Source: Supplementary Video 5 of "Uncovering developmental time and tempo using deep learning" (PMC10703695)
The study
The authors film many zebrafish embryos by automated microscopy through the first day of development. They train a neural network (a Twin Network) that scores how similar two embryo images are, and use it to stage embryos, measure developmental tempo and compare individuals with one another.

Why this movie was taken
It belongs to the part on natural variability among sibling embryos laid at the same time and kept under the same conditions. It is a single-panel, close-up view of one untreated wild-type embryo from a batch of 16 siblings filmed together. The images are greyscale with no fluorescent marker. The methods describe this kind of recording as made on an ACQUIFER Imaging Machine with a 2x objective at 28 °C. The printed clock gives hours:minutes post-fertilization (hpf), from 01:30 to 25:26. The file has 900 frames, of which about 447 are distinct, so distinct frames are roughly 3.2 min apart (calculated, not stated). Scale bar 500 µm.

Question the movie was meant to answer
How does the morphology of this individual embryo change over the recorded day, and when does each change occur?

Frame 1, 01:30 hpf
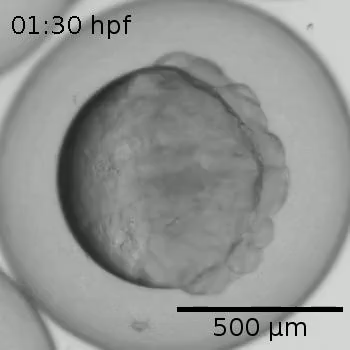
The zebrafish embryo is in early cleavage. A cap of large blastomeres divides on top of a single yolk cell, all inside the transparent chorion and the fluid-filled perivitelline space. The embryo lies on its side, so the blastomeres at the animal pole stand in profile against the uncleaved yolk mass. With no label, contrast comes only from light bent by cell and yolk surfaces.

From other work, these first divisions are meroblastic: furrows cut the blastodisc but not the yolk, and the marginal cells stay open to the yolk cytoplasm. They run roughly every 15 minutes, nearly in step, without growth and on maternal mRNA and protein, because the zygotic genome is still largely silent. Cells therefore get smaller at each round.

Here the blastomeres form a row of rounded bulges, each roughly 90–165 µm wide, separated by clear clefts. Cell size fits about the 16-cell stage expected at 1.5 hpf, though one side view cannot give an exact count. The blastodisc already looks unusual: it is only about 80 µm thick and wraps around nearly half the yolk profile, whereas a normally developing sibling at the same minute has a cap about 200 µm high. The yolk is also longer along the animal–vegetal axis, roughly 620 µm against 500–530 µm, so less cytoplasm may have streamed out of it into the blastodisc, which is a guess. Weak adhesion between the rounded cells could also flatten the cap.

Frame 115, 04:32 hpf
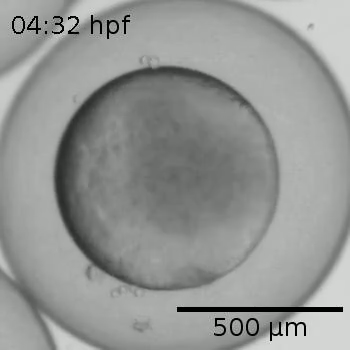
Cleavage continues, but this blastoderm forms abnormally: a small island of cells builds up on the yolk instead of a broad, solid cap. At 02:02 a clear band of apparently undivided cytoplasm lies between a thin cell layer and the yolk. By 03:06 fine-grained cells form a steep mound, about 180 µm above the yolk but with a dense core only about 225 µm wide, and a glassy wedge beside it is as featureless as the perivitelline fluid. A separate patch of cells about 100 µm wide sits at the edge of the yolk. The normal sibling has a finely cellular blastoderm across its whole cap, about 600 µm wide.

The clear wedge is probably cytoplasm that was never cut into cells, although trapped fluid could look alike. In cellular island embryos, which lack maternal Aurora B function, distal furrows fail and an island of cells sits on an expanded syncytium (PMC2686166). That is a resemblance only; nothing here reports the cause.

The mound's outline is largely smooth by 03:31, probably as an enveloping layer tightens. In other work the mid-blastula transition comes near 3 hpf; it is not resolved here. The mound sinks into a nearly circular profile by about 04:06, and its dense patch shifts from the edge toward the embryo's centre, so the embryo has probably rolled too and doming cannot be judged. Several round bodies, possibly shed cells, now lie beside it.

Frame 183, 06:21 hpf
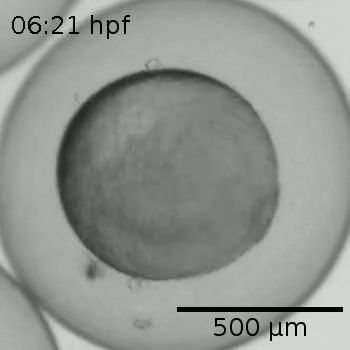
The embryo is rolling slowly, so a spread of the blastoderm cannot be separated from a changing view. The dense patch drifts away from its earlier place, loses its border from about 05:07 and gives way to a nearly even, finely textured field by 05:46. That field is probably largely a view down onto the blastoderm, and I cannot give a percentage of epiboly.

In other zebrafish work, deep cells intercalate radially while the yolk syncytial layer and enveloping layer advance. Near 50% epiboly, mesendoderm precursors internalise at the margin, forming the germ ring and then the shield at about 6 hpf.

By 06:05 two dense zones stand at the rim. One is the small isolated cell patch already present since about 03:06, which can be followed as it travels round the rim with the embryo; it is therefore not a new shield. The other, and a dense arc that crosses the embryo at 06:21, may show part of the germ ring. The profile also becomes slightly oval, about 30 µm shorter in one direction, in the last 3 minutes, which suggests some reorientation. The dorsal side remains unassigned.

One of the round bodies beside the embryo turns from pale to dark and fuzzy between about 05:39 and 05:46, while the embryo itself stays intact. It is probably a shed cell dying and coagulating, though a small yolk leak cannot be excluded.

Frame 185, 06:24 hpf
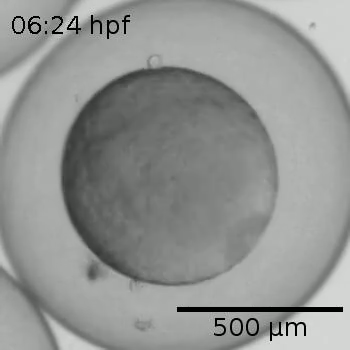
The embryo has most likely turned inside its chorion, so a different side of the gastrula now faces us. Within about 3 minutes the dense arc across it is gone, a fainter dense band lies on the opposite side, and a paler yolk zone appears around the isolated cell patch, which moves from the rim onto the visible face. The profile goes from oval to nearly circular, about 650–690 µm across. The chorion and the small bodies around the embryo barely move, so the embryo itself turned rather than the whole egg.

In other zebrafish work, the epiboly margin advances only a few micrometres per minute at most, too slowly to redraw the pattern this fast. The embryo floats free in perivitelline fluid, so a shifting balance between cells and yolk may have tipped it, though that is a guess.

The oval outline at 06:21 was therefore probably a passing view or brief deformation, not lasting elongation. The new band may be germ ring seen from another angle, but stage and dorsal side stay unassigned.

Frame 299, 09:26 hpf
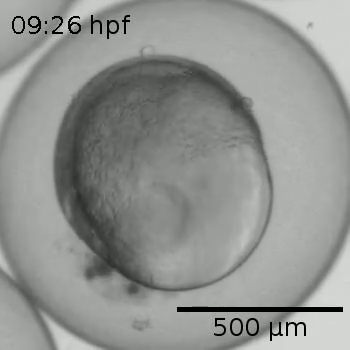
The blastoderm is advancing over the yolk in clear epiboly, but late. Between 06:24 and 06:56 the embryo rolled further, bringing the cell cap into side view with bare yolk opposite. The pose then changes more slowly, so later changes mostly reflect tissue movement.

The cell layer at the animal side thins from roughly 110 to 60 µm as its textured front spreads over the yolk. On one flank the front moves about 100 µm from 08:26 to 09:26, near 2 µm/min. A shallow waist forms there; in other zebrafish work, an actomyosin ring in the yolk syncytial layer pulls the margin vegetally and can pinch the yolk.

Much yolk still looks bare, whereas siblings filmed beside it show little or none by about 09:15, so this individual lags even allowing for tilt. The isolated cell patch lies blurred against the bare yolk, away from the main front, and seems to become a dark arc by 09:26, so part of its blastoderm may never have joined the spreading sheet.

A second round body beside the embryo darkens between 06:50 and 07:02. From about 08:58 a faint halo spreads between the two dark bodies, next to the margin. The bodies are probably dying shed cells; the halo may be the first leaking yolk.

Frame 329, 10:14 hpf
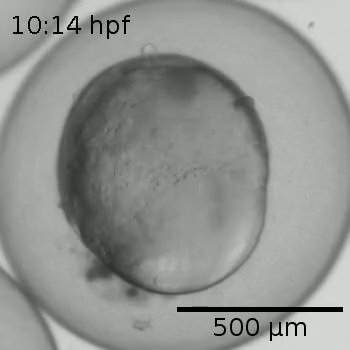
The blastoderm keeps advancing in epiboly but has not closed over the yolk. Its visible front moves about 80 µm vegetally in 48 minutes, near 1.7 µm/min. Most of that comes between 09:36 and 09:49, when internal shadows also shift, so slight turning probably inflates the fast phase.

The front narrows from a ragged band into a finely dotted line by 10:08. This may be the enveloping-layer margin tightening against the yolk syncytial layer, though focus could contribute. The waist moves vegetally too, and the embryo becomes modestly more oval, gaining roughly 15–20 µm along one axis and losing a similar amount across. Such lengthening fits margin constriction, but turning could mimic it.

A dense patch about 100 µm wide emerges at the embryo's animal-side edge from 09:42 and darkens. It may be converging axial tissue such as the prechordal plate, or simply a local heap of cells turned into view; one view cannot decide.

In standard staging at 28.5 °C, the yolk closes and the tail bud forms near 10 hpf. By about 10:10 no sibling filmed alongside shows bare yolk and several already have a tail bud, so the bare yolk here is a real delay of this individual.

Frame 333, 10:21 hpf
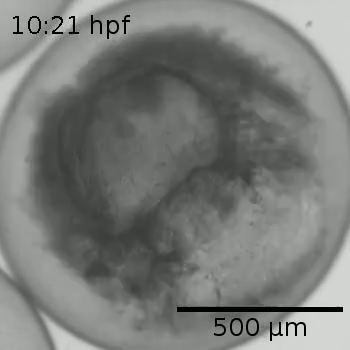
The embryo's yolk cell ruptures before epiboly closes, and the gastrula collapses. By 10:18 the shallow waist has become a deep cleft at the blastoderm margin, dividing a cell-covered animal half from a rounded mass of vegetal yolk. That yolk has lost its smooth membrane outline, and faint plumes spread into the perivitelline fluid on both sides. By 10:21 dark, granular material surrounds the embryo within the still-intact chorion, and the animal remnant, still edged by layered blastoderm, is about 400 µm across where the embryo had been about 630 µm. The spilled yolk probably darkens because its proteins precipitate in the dilute fluid and scatter light.

In betty boop embryos, which lack maternal MAPKAPK2 function, the blastoderm margin constricts abruptly at 50% epiboly and bursts the yolk cell (PMC2652113). The cleft here looks similar, so actomyosin tension at the lagging margin could have burst this yolk cell, but a weak membrane inherited from its abnormal cleavage is equally possible. The cleft and the leak first appear in the same frame, so the movie cannot show which came first. The halo that spread beside the margin before 09:26 now looks more like an early leak.

Such lysis is normally lethal, so the earlier lag probably reflected a failing embryo rather than healthy sibling variation.

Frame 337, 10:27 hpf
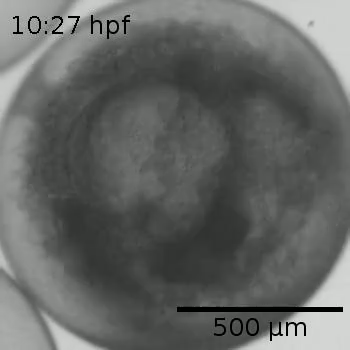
The ruptured yolk cell's contents keep dispersing through the perivitelline space, while the remnant of the gastrula loses its shape. Most of the redistribution happens by 10:24, when cloudy material fills the previously pale vegetal side. By 10:27 the haze reaches the chorion along more of its circumference, and a dense mass has built up beside the remnant. Flow from the rupture probably does most of this, with settling and further yolk-protein precipitation adding to the dense areas.

The remnant stays roughly 400–450 µm across, so its main collapse was already over by 10:21. Its straight, cleft edge gives way to a rounder, blurred outline, as expected if the constricted margin has lost its tension, though rolling could also do this. The dense patch tentatively called axial tissue is no longer recognisable.

A pale, rounded area beside the remnant at 10:24 soon blurs; it may be a yolk lobe or just a gap in debris. The chorion remains intact and confines the spill, whose opacity hides whether any cells still live.

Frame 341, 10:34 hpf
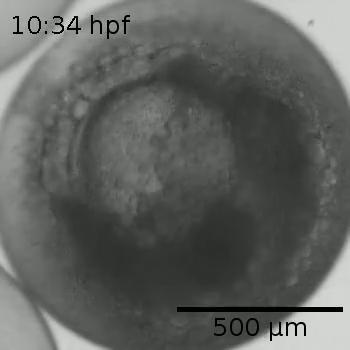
The burst embryo is breaking down into separate components: spilled yolk condenses on some sides while rounded bodies come loose or are uncovered on another. Most of the change comes by 10:30, when dense material fills the paler zone beside the remnant that might have been a yolk lobe. By 10:34 it joins the mass below, so an opaque crescent now wraps much of the remnant. Continued yolk-protein precipitation and flow probably both contribute.

On the opposite flank the coarse haze thins, revealing round bodies up to about 40 µm across and a thin curved contour hugging the remnant. The bodies could be swollen, dissociating blastoderm cells, or yolk globules; most seem large for single deep cells of a gastrula. The contour lies where layered blastoderm edged the remnant at 10:18 and 10:21, so it is probably the remaining outer cell layer rather than newly formed membrane.

The pale core stays about 430 µm wide, without renewed epiboly. It probably still carries blastoderm on its surface, though some of it may be residual yolk. Fine haze now reaches nearly the whole chorion, which still contains it.

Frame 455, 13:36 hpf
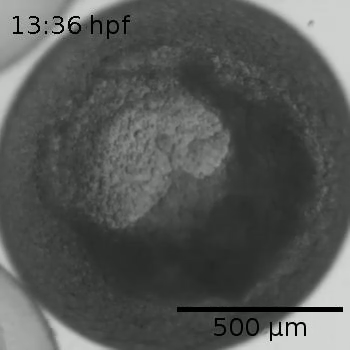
The burst embryo is no longer undergoing organised morphogenesis; its remnant is coarsening into a lobed, pebbly aggregate. By 11:06 the smooth pale core has a grainy surface. A curved edge divides it by 11:34, and by 13:07 a separate lobe about 170 µm wide has a sharp outline beside a larger one. The grains are roughly 10–20 µm, so they are probably rounded blastoderm cells losing their tight contacts, though coagulated yolk globules could look similar. Rounding of the lobe might mean that some cells still adhere and contract, but passive clumping is equally possible.

The haze becomes nearly uniform to the chorion by about 11:34, then changes little, suggesting that the spill has largely finished mixing. It also hides most of the large round bodies seen at 10:34. The opaque mass stays in place, probably as settled, precipitated yolk.

In standard staging, healthy embryos have roughly eight somites by 13 hpf, and a sibling filmed alongside has a head with an optic primordium and somites at 13:36; none are recognisable here, nor is a body axis. The grain size makes residual yolk a less likely reading of the core than blastoderm.

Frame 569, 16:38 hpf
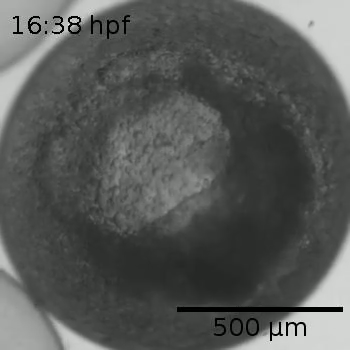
The remnant pulls together: its two lobes join into one pebbly mass. The notch between them, roughly 70–90 µm deep at 13:36, is mostly filled by 15:09 and replaced by a nearly straight edge by 15:38, an average of under 1 µm/min. Surface pits on the larger lobe stay roughly in place, so the gap fills locally rather than the whole remnant turning.

In other embryos, living cell aggregates fuse this way as cadherin adhesion and cortical tension reduce exposed surface. That may be happening here, but sliding, settling or swelling of dead material would also close the gap, and shape alone does not prove that the cells live.

A darker gap meanwhile separates the mass from the granular material on its upper flank, perhaps through compaction or accumulating debris. After 16:06 one end blurs and the lower edge sharpens, possibly a fold or tilt.

Healthy embryos would have about 14 somites; no axis forms here. Cells may survive, but embryonic patterning has not visibly recovered.

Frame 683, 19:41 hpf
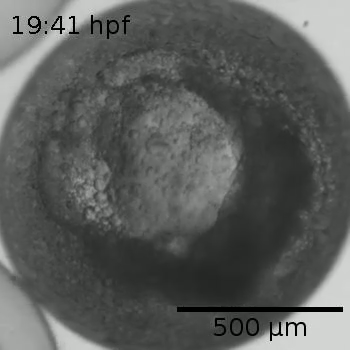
The remnant is separating into a smoother, compact core and a looser flank of rounded bodies, with most of the change between 17:39 and 18:40. The flank bodies stand out by 18:08 and measure about 20–40 µm. They may be dissociated, swelling cells, as in necrosis, or yolk globules. A darker gap opens between them and the core; adhesion may have failed there, covering debris may have cleared, or it may only be a shaded fold in the surface.

The core's pebbly face becomes a smoother surface with scattered pits, while its straight lower edge disappears and a new margin forms up to roughly 100 µm farther out. Central pits hardly move, arguing against whole-body rolling. Surviving cells could be flattening and spreading, but swelling, local tilt or the blurred lobe beneath coming into focus could look similar.

Change slows after 19:12. Healthy embryos would have about 21 somites; no axis or somites appear here.

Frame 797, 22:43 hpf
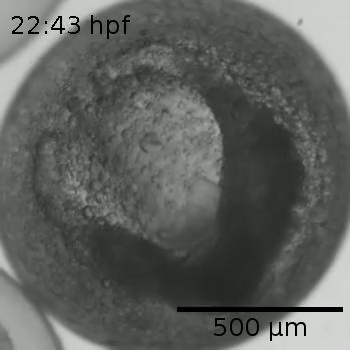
The remnant loses its corner and rounds up, while a smooth lobe appears at its lower edge. The corner facing the opaque yolk blunts mainly between 20:10 and 20:42, and that margin ends about 45 µm farther in. A crescent-shaped surface pit drifts the same way by only about 20 µm, so drift or slight tilt explains part of the retreat and local reshaping the rest. Neighbouring pits largely keep their arrangement, giving no sign of extensive cell rearrangement on this face.

The pit-free lobe starts as a dim patch by about 20:30 and has a sharp curved border, about 80 µm across, by 21:42. It may be a fluid-filled blister, residual yolk or an exposed cell sheet. The loose flank also looks finer-grained, perhaps as large bodies break up or sink from focus. The dark gap between that flank and the core has largely filled with pebbly surface, so it was more likely a shaded fold than a lasting separation.

Healthy embryos near 22 hpf have about 26 somites and a tail; none are recognisable here.

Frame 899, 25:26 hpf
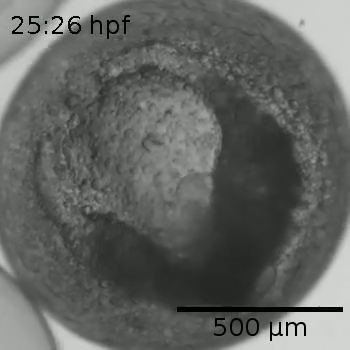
The remnant undergoes only slow, local reshaping, with no sign of renewed development. Its yolk-facing margin retreats by about 30 µm beside the smooth lobe, mainly after 23:38, leaving a stepped edge. The lobe's curved border shifts roughly 20 µm the same way, while its far end dims and blurs. The crescent-shaped pit and its neighbours barely move, so this is local shrinkage, sagging or covering by precipitated yolk, not whole-body rolling. Opaque material also gains about 30 µm on the loose flank's lower side, where several round bodies disappear from view, perhaps breaking down or being buried. At the outer edge of the yolk mass, a translucent oval body, roughly 60 by 80 µm, becomes visible by about 24:06; it may be a yolk globule or vesicle.

In standard staging, healthy embryos near 25 hpf have a straightening trunk, early pigment and a beating heart, and a normal sibling at this minute has a clear head, eye, trunk and tail. None is recognisable here. For this individual, organised development ends with yolk rupture near 10:18, but its form had departed from its siblings' since the thin blastodisc of early cleavage. Later changes probably reflect breakdown and settling, although unlabelled images cannot exclude some surviving cells.

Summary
A zebrafish embryo divides its blastodisc on top of an undivided yolk cell, then spreads the resulting blastoderm over the yolk by epiboly, partly drawn, in other work, by actomyosin tension at the yolk margin. This embryo was at roughly the 16-cell stage at 01:30, but its blastodisc was thin, about 80 µm against about 200 µm in a normal sibling. By 03:06 it had built a small mound of cells beside a clear, apparently undivided wedge and a separate cell patch, instead of a solid cap. Its profile was round by about 04:06, and it rolled inside the chorion, most abruptly between 06:21 and 06:24. From about 06:56 to 10:14 the blastoderm visibly advanced at roughly 2 µm/min, but much yolk remained bare when siblings had closed theirs, and a waist formed at the margin.

By 10:18 the waist was a deep cleft and yolk was escaping. By 10:21 the embryo had collapsed, and at 10:27 cloudy yolk was filling the perivitelline space. The remnant later became pebbly, merged its lobes by 16:38 and slowly reshaped until 25:26, without a recognisable axis, somites or tail.

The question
The movie answers the question partly. It clearly times this individual's failure: intact at 10:14, cleft and leaking at 10:18, collapsed at 10:21, and without recognisable development through 25:26, in line with the batch legend, which puts its dissociation around 10 h 20 min. Comparison with siblings shows that the departure begins much earlier, with blastoderm shape already abnormal in cleavage and epiboly late by about 09:15.

Doming, germ ring and shield cannot be timed reliably, because the embryo rolled between about 04:06 and 06:56. Later organogenesis never appears, so one failed sibling says little about normal variation in healthy tempo.

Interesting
1. A thin blastodisc and a small cell island on clear material preceded everything else. Incomplete cleavage could have left part of the cytoplasm undivided, as in cellular island (Aurora B) embryos (PMC2686166), which it resembles. I am confident of the abnormal shape but unsure of the cause. Membrane and nuclear markers from the first cleavages would show whether the clear wedge is a syncytium.

2. Delay and a waist preceded rupture at the margin. Constriction of a lagging margin may have burst the yolk cell, as precocious constriction does in betty boop embryos (PMC2652113). I am moderately sure of the sequence but unsure of the cause. Myosin and membrane reporters, compared with siblings, could test this, as could locally relaxing the ring by laser cutting in embryos with delayed epiboly.

3. Round bodies beside the embryo turn dark near 05:45 and 07:00, and a halo spreads from about 08:58. The bodies are probably dying shed cells and the halo may be an early yolk leak, a warning over an hour before rupture. Confidence is low. Fluorescent dextran injected into the yolk, with a nuclear marker, would separate these.

4. The remnant's lobes merge between 13:36 and 15:38, hours after rupture. Some cells may have kept adhesion and contractility without embryonic patterning, but settling or swelling of dead material remains possible. Confidence is low. Viability dyes, nuclear and cadherin reporters, and killed remnants as controls would test it.

